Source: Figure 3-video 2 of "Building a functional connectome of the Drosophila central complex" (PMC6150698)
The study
The authors test which central complex cell types are functionally connected in ex vivo brains of adult female Drosophila. They activate one cell type with light and image calcium in another by two-photon microscopy.

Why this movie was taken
It is an example of one tested pair. GL-N1 neurons (candidate presynaptic) express CsChrimson; P-EN1 neurons (candidate postsynaptic) express GCaMP6m, brighter when calcium rises. Top left: average projection, with the measured region outlined in yellow. Top right: schematic of the pair; the dashed box marks the approximate area imaged, apparently the upper ellipsoid body. Bottom left: the fluorescence movie in false colour (lookup scale not given). Bottom right: fluorescence (ΔF/F0) in the outlined region against time in seconds, with a dot moving along the already drawn curve to mark the current frame. The grey bar is stimulation (590 nm, 2 ms pulses at 30 Hz), about 0 to 1 s on the axis; pulse number for this movie is not stated. No scale bar.

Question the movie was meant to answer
Does P-EN1 fluorescence change when GL-N1 is stimulated, and if so in which direction, when and where?

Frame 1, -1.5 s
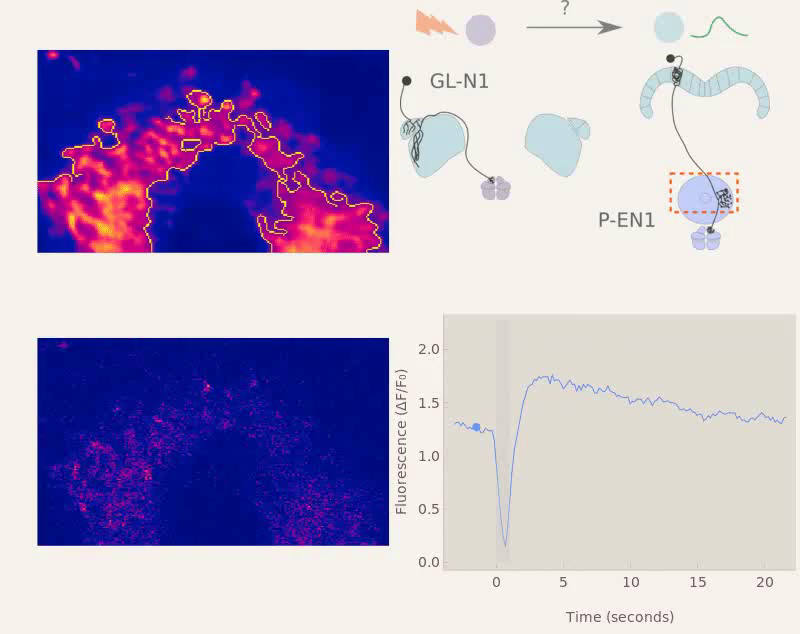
The P-EN1 neurons are at rest, about 1.5 s before stimulation, with GCaMP6m fluorescence well above the reference level: the marker sits near 1.3 ΔF/F0. How F0 was set is not given, so this is not an absolute calcium level, but it leaves room for a fall as well as a rise.

Each P-EN1 neuron receives input in the protocerebral bridge and sends branches to one ellipsoid body tile and to a nodulus. In behaving flies, P-EN neurons help rotate the heading signal around the ellipsoid body as the animal turns. GL-N1 arborizes in the lateral accessory lobe and gall and projects to the noduli, so the two types most plausibly meet in the noduli, outside this field. The ellipsoid body arbors therefore report, at a distance, what GL-N1 does to P-EN1. Light-gated CsChrimson will depolarize GL-N1: excitation should raise P-EN1 calcium, whereas inhibition should lower it if the cells are tonically active.

P-EN1 arbors form an arch around the dark central canal, with weak, speckled signal, somewhat denser on the flanks than across the top. No single sector stands out as a heading bump, though single-frame noise could hide modest differences. The marker lies on a nearly flat baseline.

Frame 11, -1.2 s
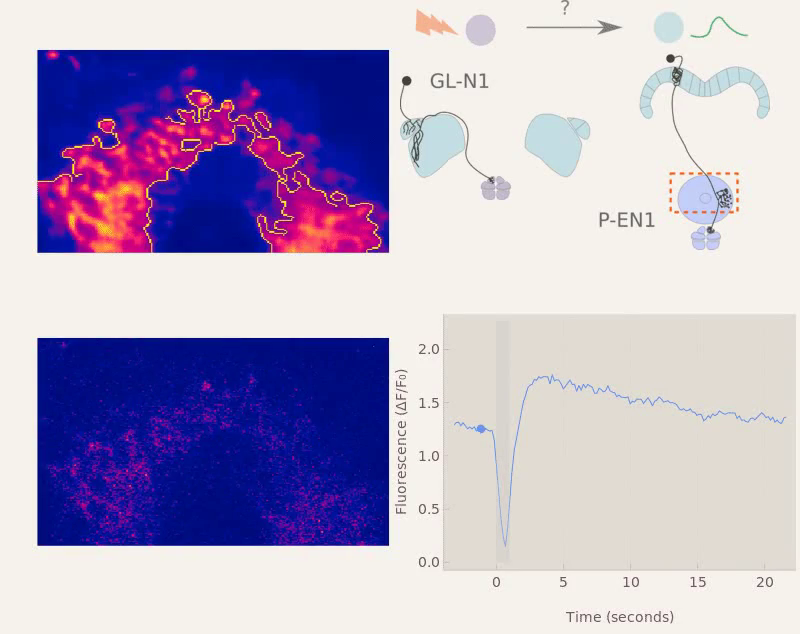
The P-EN1 population stays at rest, with no change in calcium beyond noise: the marker remains near 1.25 ΔF/F0, and GL-N1 has not yet been driven. Individual bright specks in the ellipsoid body arbors come and go between frames, as expected from low photon counts, while the overall arch, denser on its flanks, persists. No sector brightens steadily and no patch of activity travels around the arch.

This steadiness means that a fast, large change at light onset could not be put down to spontaneous fluctuation of the population. It does not show that single P-EN1 cells are silent or regular. The measurement pools arbors from many neurons, and GCaMP6m smooths over individual spikes, so ongoing but unsynchronised firing would probably look just as flat. An isolated brain also receives no turning signals from a moving body, which may be why no shifting bump appears.

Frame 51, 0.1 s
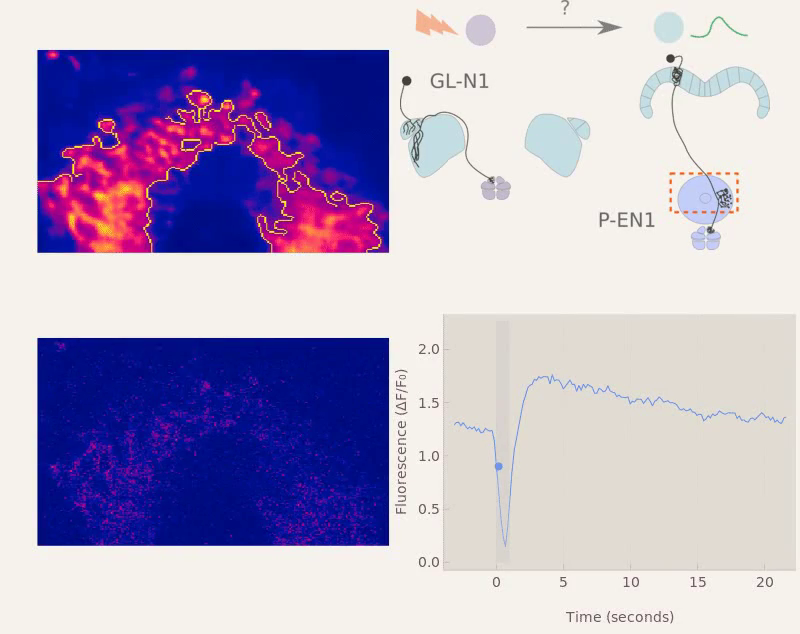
P-EN1 calcium begins to fall as GL-N1 is activated, pointing to a net inhibitory effect. After holding near 1.25 ΔF/F0 until about -0.3 s, the marker drops to roughly 1.15 at the edge of the stimulus bar, then to 0.9 just inside it. The slight lead over time zero is within about one frame, so it is not evidence of a response before the light.

The arbors on both flanks and across the top dim without changing their layout, so many P-EN1 neurons are probably suppressed together, with no sector spared or brightened. For a fall to be possible, P-EN1 must have had ongoing calcium entry at rest. GL-N1 probably hyperpolarizes or shunts these cells, perhaps at the noduli, so that spiking and calcium influx in the ellipsoid body fall. Calcium extrusion and dye unbinding would spread the decline over several frames. The transmitter, and whether the connection is direct, remain open.

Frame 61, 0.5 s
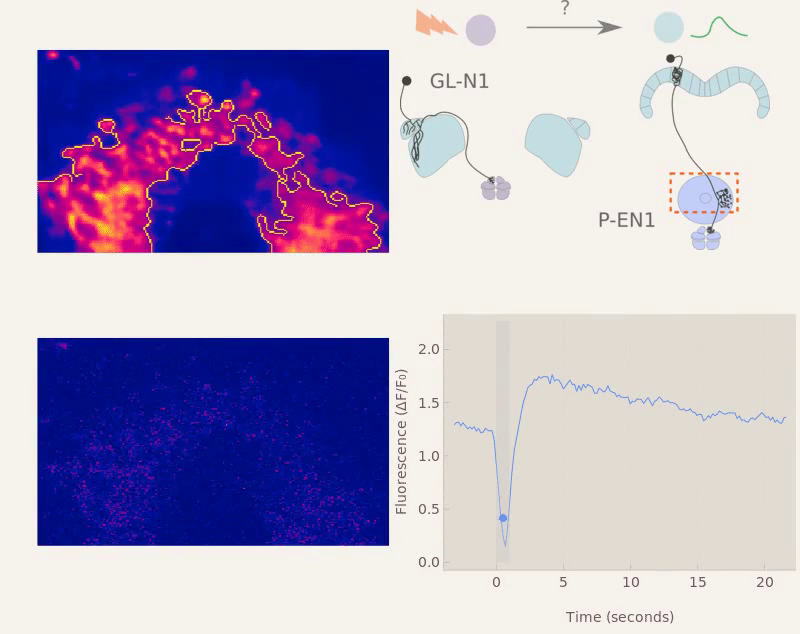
P-EN1 calcium keeps falling while GL-N1 is driven, so inhibition outlasts light onset and has not yet levelled off. The marker drops from 0.9 to about 0.65 and then 0.41 ΔF/F0, in nearly equal steps. If ΔF/F0 is defined conventionally, fluorescence is now more than a third below its pre-stimulus level.

The arbors fade on both flanks and across the crest, where a small bright spot persists at 0.3 s but is nearly lost by 0.5 s. No sector is clearly spared, consistent with GL-N1 affecting much of the population. A small patch outside the arch stays visible, arguing weakly against a focus or detector artefact.

With calcium entry reduced, pumps and exchangers probably clear what remains and GCaMP6m releases its calcium. A sudden, complete block would be expected to give a slowing decay; the steady slope may mean inhibition is still building with repeated pulses, though any smoothing of the trace could straighten it too.

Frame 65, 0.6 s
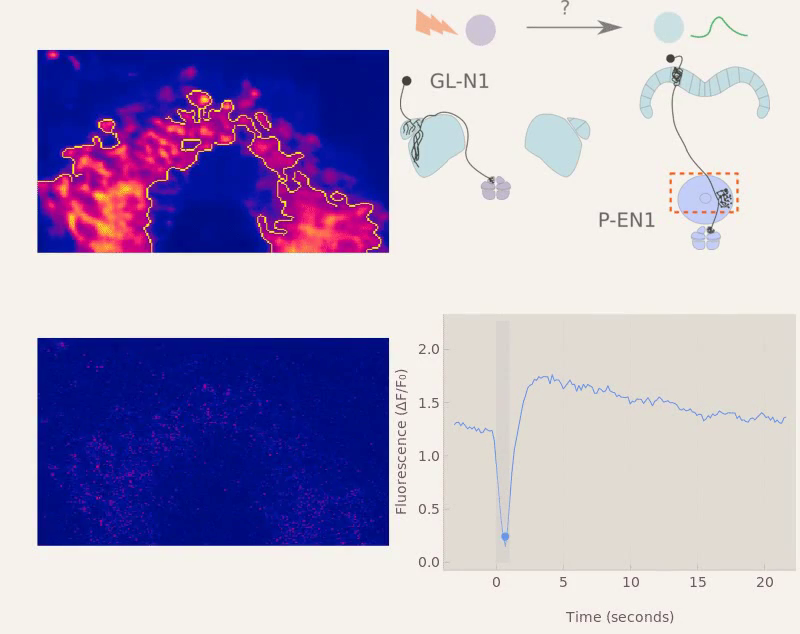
P-EN1 calcium is still falling under GL-N1 drive, but the fall is starting to slow. The marker moves from 0.41 to about 0.24 ΔF/F0, a smaller step than the two before it (each about 0.25). By the conventional definition, fluorescence is now roughly 45% below its pre-stimulus level.

Both flanks fade further. Sparse signal remains there and at the crest, with no sector switched on or clearly spared, so suppression still appears widespread. Residual fluorescence need not mean residual firing: GCaMP6m glows dimly even at low calcium and lags behind changes in spiking.

The slowing probably means that extrusion is drawing calcium toward a new low level and the sensor has less bound calcium left to release. Weakening inhibition could also contribute, for example through synaptic depression or CsChrimson desensitization. One smaller step cannot separate these explanations, and it makes the earlier suggestion that inhibition is still building less compelling.

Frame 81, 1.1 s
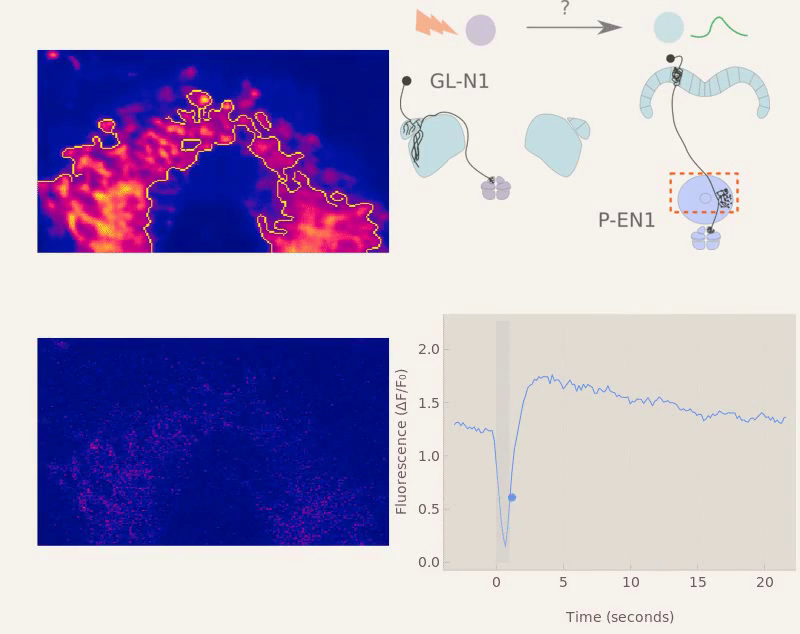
P-EN1 calcium bottoms out and then turns sharply upward as GL-N1 stimulation ends, so the suppression depends on continued drive. The marker reaches about 0.15 ΔF/F0 at 0.8 s, and the arbors themselves fall to about half their resting fluorescence, before it climbs to 0.32 at the edge of the stimulus bar and 0.61 just beyond it. The turn slightly precedes the end of the bar, but by no more than about one frame, like the apparent lead at onset, so it is not clear evidence that inhibition was already failing.

The fall was shared by all sectors, but the return is beginning unevenly: the flanks and the shoulder beside the brighter flank are back near 0.7 of rest by 1.1 s, whereas the crest and the opposite shoulder turn about a frame later and reach only about 0.6.

Calcium entry has probably resumed because P-EN1 cells spike again once inhibitory transmitter clears. The prompt return argues against inhibition that lingers for seconds, and suggests that their excitatory or intrinsic drive survived the stimulus. The last step up, 0.29, exceeds any step of the fall, so rebound excitation may be adding to simple release; in patch recordings, P-EN neurons often fire rebound spikes after a hyperpolarizing pulse (PMC5440168).

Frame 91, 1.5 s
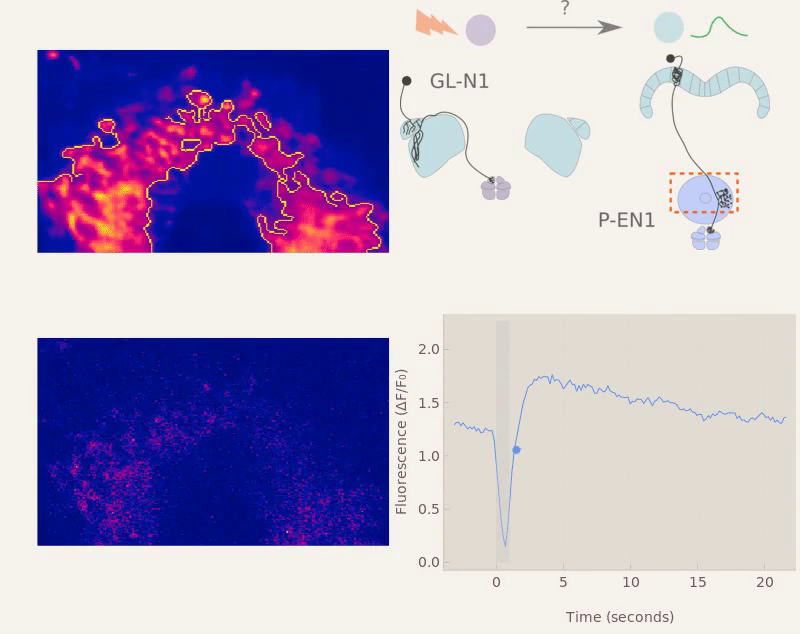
P-EN1 calcium continues to recover now that GL-N1 drive has ended, but the arbors do not recover together. The pooled marker rises from 0.61 to 0.87 and then 1.06 ΔF/F0, with about four-fifths of the lost signal returned half a second after the light. Behind that average, the brighter flank has regained its resting fluorescence by 1.5 s, the other flank is at about 0.93 of rest, and the crest and the shoulder between it and that second flank are only near 0.77.

This spread is larger than frame noise and too long to be scan timing within a frame. Since all sectors fell in step, it probably reflects uneven return of drive rather than uneven suppression. Each nodulus receives P-EN neurons whose arbors spread around the ellipsoid body, so a left-right difference in GL-N1 would not readily favour one sector. Recurrent partners restarting one arc sooner, or cells differing in excitability, are possible. The lead is broad and graded, not a narrow heading bump.

Because GCaMP6m typically rises faster than it decays, the large upward step I took earlier as a hint of rebound is weak evidence; simple release could still account for most of the recovery. The stronger test is whether calcium overshoots rest.

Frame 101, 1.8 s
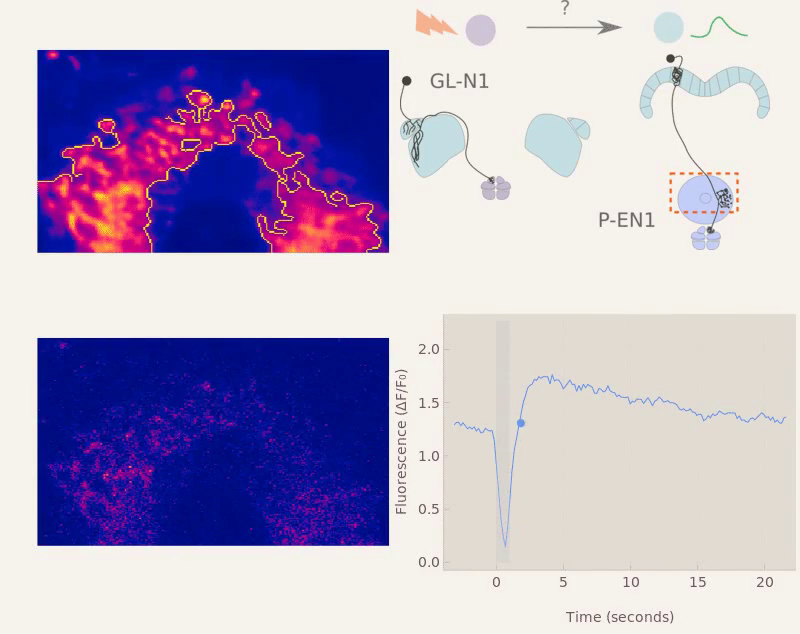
P-EN1 calcium, pooled over the arbors, has returned to its resting level about 0.8 s after GL-N1 drive ended and is still rising. The marker goes from 1.06 to about 1.17 and then 1.31 ΔF/F0, just above the value immediately before the light (about 1.25) but within the earlier baseline range.

The pooled return hides two states. The brighter flank is already about 10% above its resting fluorescence, the other flank has just reached rest, and the crest and the shoulder beside that second flank remain roughly 10% below it. The first arbors to recover are therefore overshooting while others are still climbing out of suppression. The brighter patch beside the canal belongs to the leading flank; it is probably a strong arbor in a recovering sector, not a separate heading bump.

The pace is also telling: the last two pooled steps, about 0.11 and 0.14, do not shrink as they would if calcium were simply relaxing back to rest. This weakens my earlier view that simple release could account for most of the recovery. P-EN1 cells in the leading sector are probably now firing more than before, perhaps because hyperpolarization primed their voltage-gated channels or because recurrent partners returned extra excitation.

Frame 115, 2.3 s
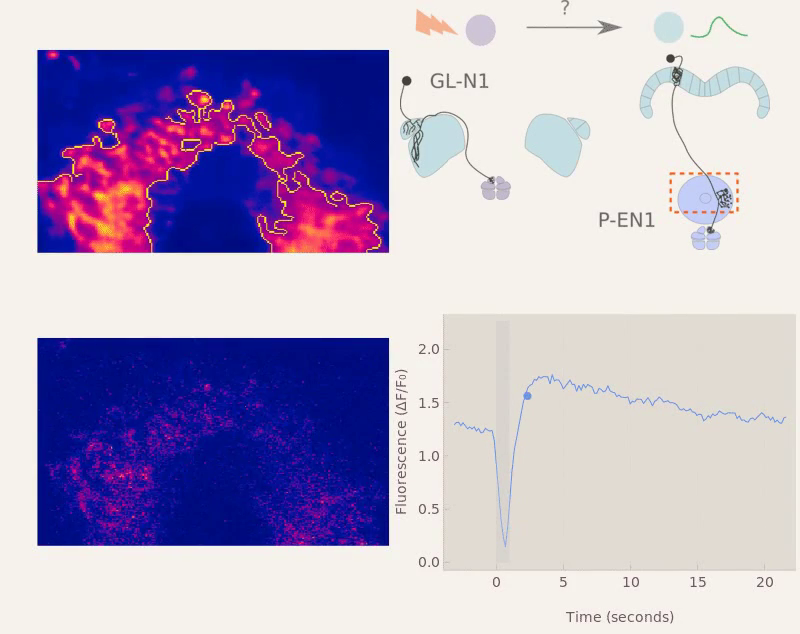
P-EN1 calcium now clearly overshoots rest, so the end of GL-N1 drive leaves these neurons more active than before rather than simply released. The marker climbs from 1.31 to 1.42, 1.50 and 1.56 ΔF/F0, past the whole pre-stimulus range (about 1.22 to 1.31) and, by the conventional definition, roughly 14% above the fluorescence just before the light. The steps are shrinking, so calcium entry and removal are probably approaching a new balance.

An overshoot still growing more than a second after the light suggests sustained extra firing rather than one brief rebound burst, although GCaMP6m lag stretches its timing. Inhibition may have primed channels that favour firing, or recurrent partners may be returning excitation; a slower excitatory effect of GL-N1, direct or indirect, is also possible.

All sectors share the rise, but the flanks still lead. They stand about 15-20% above rest, whereas the crest and the adjoining shoulder regain rest only near 2.2 s, about 0.7 s after the leading flank, and are just passing it. The patch beside the canal stays in place and strengthens with its flank, so it is probably a strong arbor, not a travelling bump.

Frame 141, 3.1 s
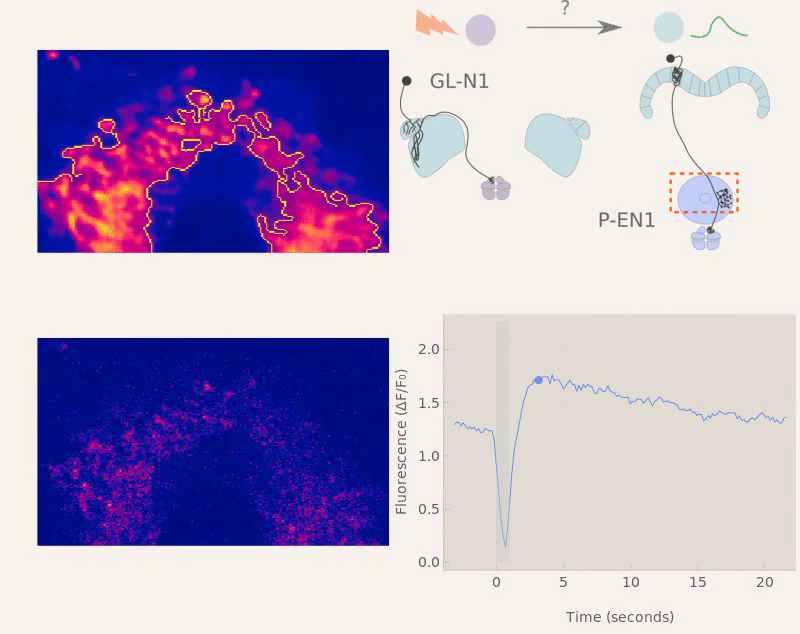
P-EN1 calcium levels off on a raised plateau about 2 s after GL-N1 drive ended, so entry and removal are now nearly balanced above rest. The marker rises from 1.56 to about 1.66 ΔF/F0 by 2.6 s, then flattens near 1.71. By the conventional definition, that is about 20% above the fluorescence just before the light.

A brief burst at release should already be fading from GCaMP6m, so these neurons are probably still firing above their resting rate. This makes fast channel priming a less complete explanation than I suggested. During the silence, sodium and calcium may have fallen inside the cells, weakening the pump and calcium-activated potassium currents that normally restrain firing. Alternatively, recurrent excitation could hold activity up; in other work, P-EN and E-PG neurons form such a loop. The trace cannot separate these.

The late sectors have now largely caught up: the crest and both shoulders are about 20% above rest and the flanks 25-30%. The spatial lead of recovery was therefore transient, the resting layout is nearly restored, and no bump forms or moves.

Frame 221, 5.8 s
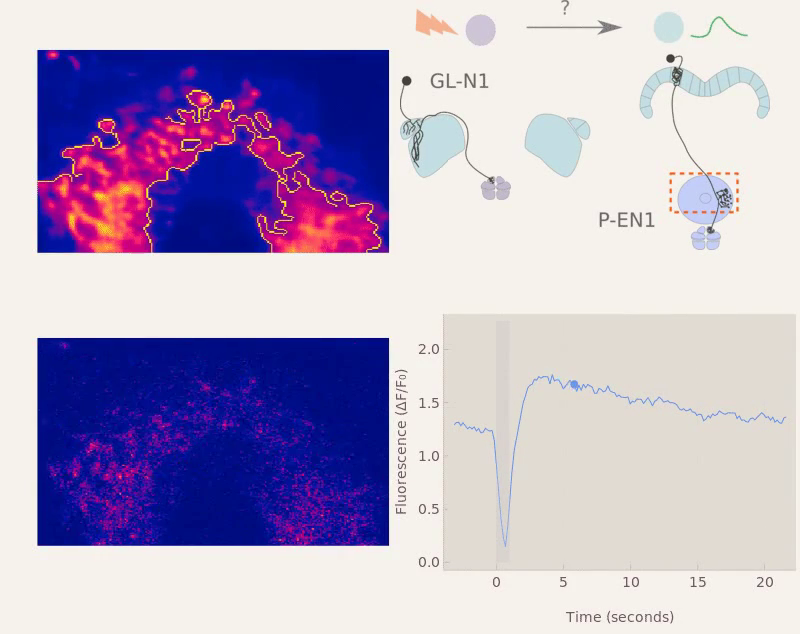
P-EN1 neurons hold their raised calcium for several seconds, and the overshoot probably passes its peak during this interval. The marker edges up from about 1.71 to 1.73-1.75 ΔF/F0 by 4.0 s, then settles near 1.65-1.67 by 5.3-5.8 s. That fall only slightly exceeds frame-to-frame jitter, but the drawn curve ahead continues slowly downward. Part of the decline could be bleaching, since the baseline also sagged before the light.

GCaMP6m would have shed a brief burst's calcium well before now, so P-EN1 firing is probably still elevated nearly 5 s after stimulation. Besides reduced pump or potassium currents and recurrent excitation, I should add disinhibition: GL-N1 cells may be less active, or their synapses depleted, after being driven hard, lifting any tonic inhibition of P-EN1. Recording GL-N1 itself would test this.

Both flanks and the arch keep their resting layout, so the excess activity remains widespread rather than condensing into a bump.

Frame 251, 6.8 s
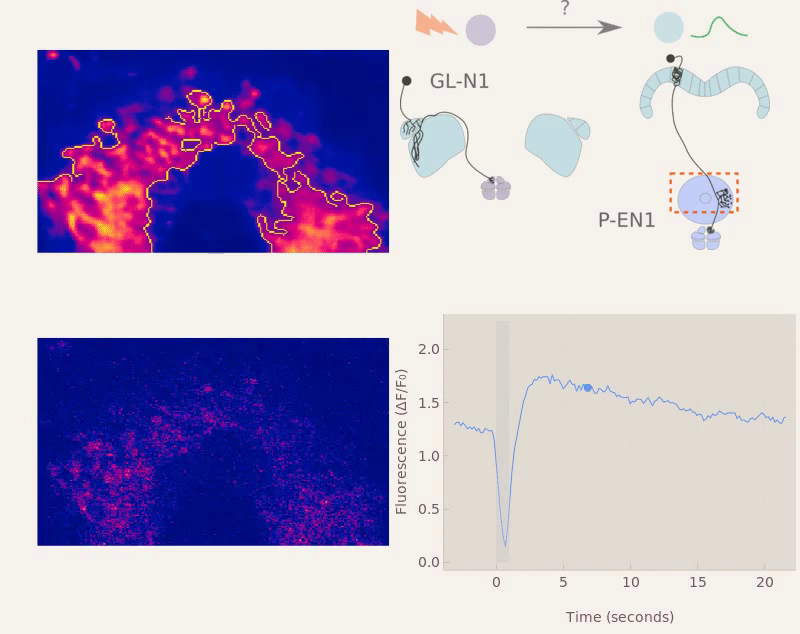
P-EN1 neurons stay in their raised calcium state, with no change beyond noise over this second: the marker wavers between about 1.61 and 1.67 ΔF/F0 and ends near 1.64. By the conventional definition, that is still roughly 17% above the fluorescence just before the light, almost 6 s after GL-N1 drive ended.

Any return to rest is therefore too slow to show within a second, whereas suppression and its release each took about a second. GCaMP6m kinetics alone cannot account for such persistence, so a slower process probably sustains calcium entry, such as altered pump or potassium currents, recurrent excitation or lost tonic inhibition. This interval does not favour one over another.

Both flanks and the arch keep their layout. A small spot at the crest brightens around 6.4 s and fades again, at a site seen before, so it is probably a fixed arbor element or bouton flickering near the noise limit, not a bump.

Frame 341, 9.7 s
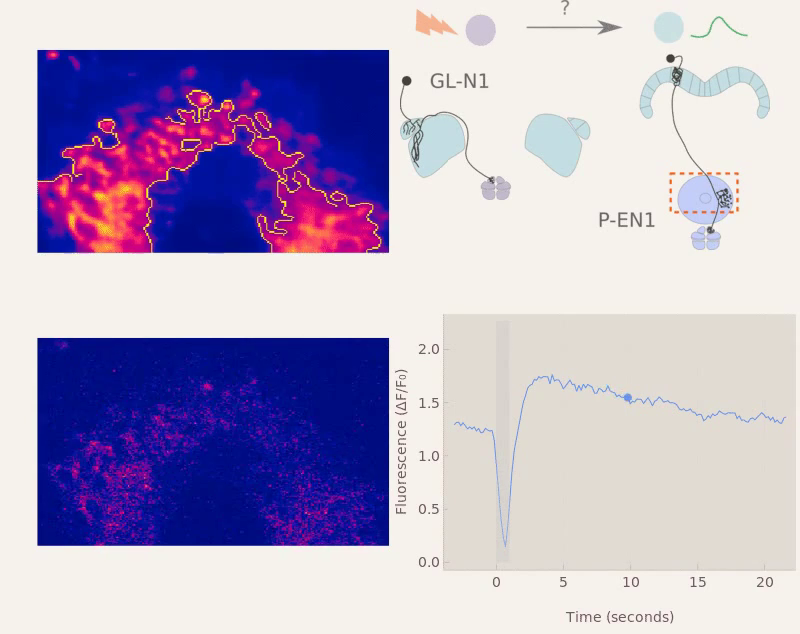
P-EN1 neurons now slowly lose some of their excess calcium, so the raised state is relaxing rather than permanent. The marker slips from about 1.64 to 1.55 ΔF/F0, mostly after 8 s. About three-fifths of the peak overshoot above the pre-light level remains.

This fall, about 0.03 per second, is far too slow to be GCaMP6m shedding calcium. It more likely tracks firing easing toward rest as a slow process wears off, such as pump or potassium currents rebuilding, or GL-N1 output recovering.

The easing is uneven. The flank that recovered second slips from about 1.25 to 1.16 times its resting fluorescence, the brighter flank falls less, and the crest holds near 1.18. Even bleaching would lower all sectors by the same fraction, so it probably explains little of this fall, although the baseline sagged at a similar rate before the light. Sectors with the larger overshoot tend to lose more, as expected if each is returning to its own rest. The crest spot recurs at the same site through the last second, supporting a fixed bouton or arbor element over mere flicker.

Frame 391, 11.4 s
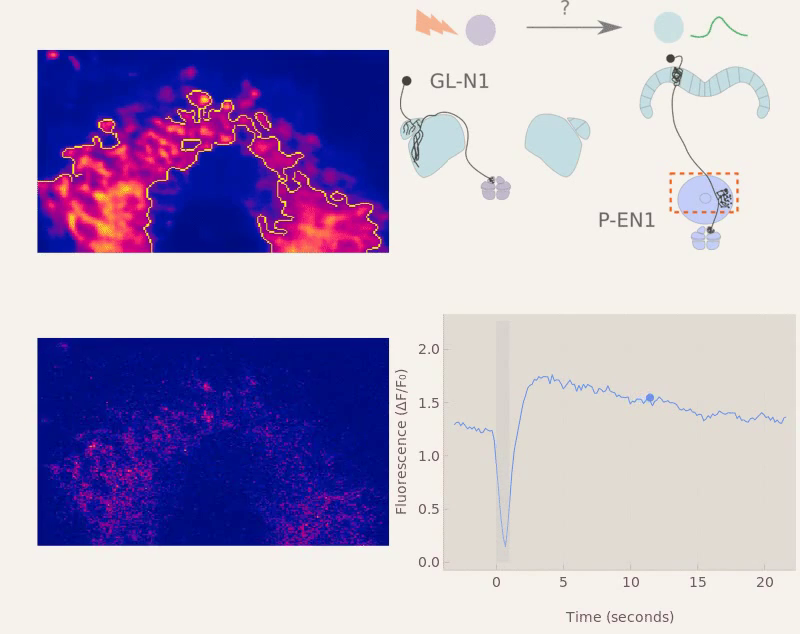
P-EN1 neurons hold the remaining part of their raised calcium, with no change beyond noise: the marker wavers between about 1.50 and 1.55 ΔF/F0 and ends near 1.54. By the conventional definition, that is still about 13% above the fluorescence just before the light, more than 10 s after GL-N1 drive ended.

The slow decline I described earlier would have taken off only about 0.05 over this time, about the size of the jitter, so the relaxation may have paused or simply be hidden. The flat stretch therefore does not show a new stable state, nor does it separate bleaching from a real easing of firing. Whatever sustains the excess calcium entry probably wears off over many seconds.

Both flanks and the arch keep their layout, and no sector gains or loses signal steadily. The crest spot stays at its site throughout, varying in strength, as a fixed bouton or arbor element would.

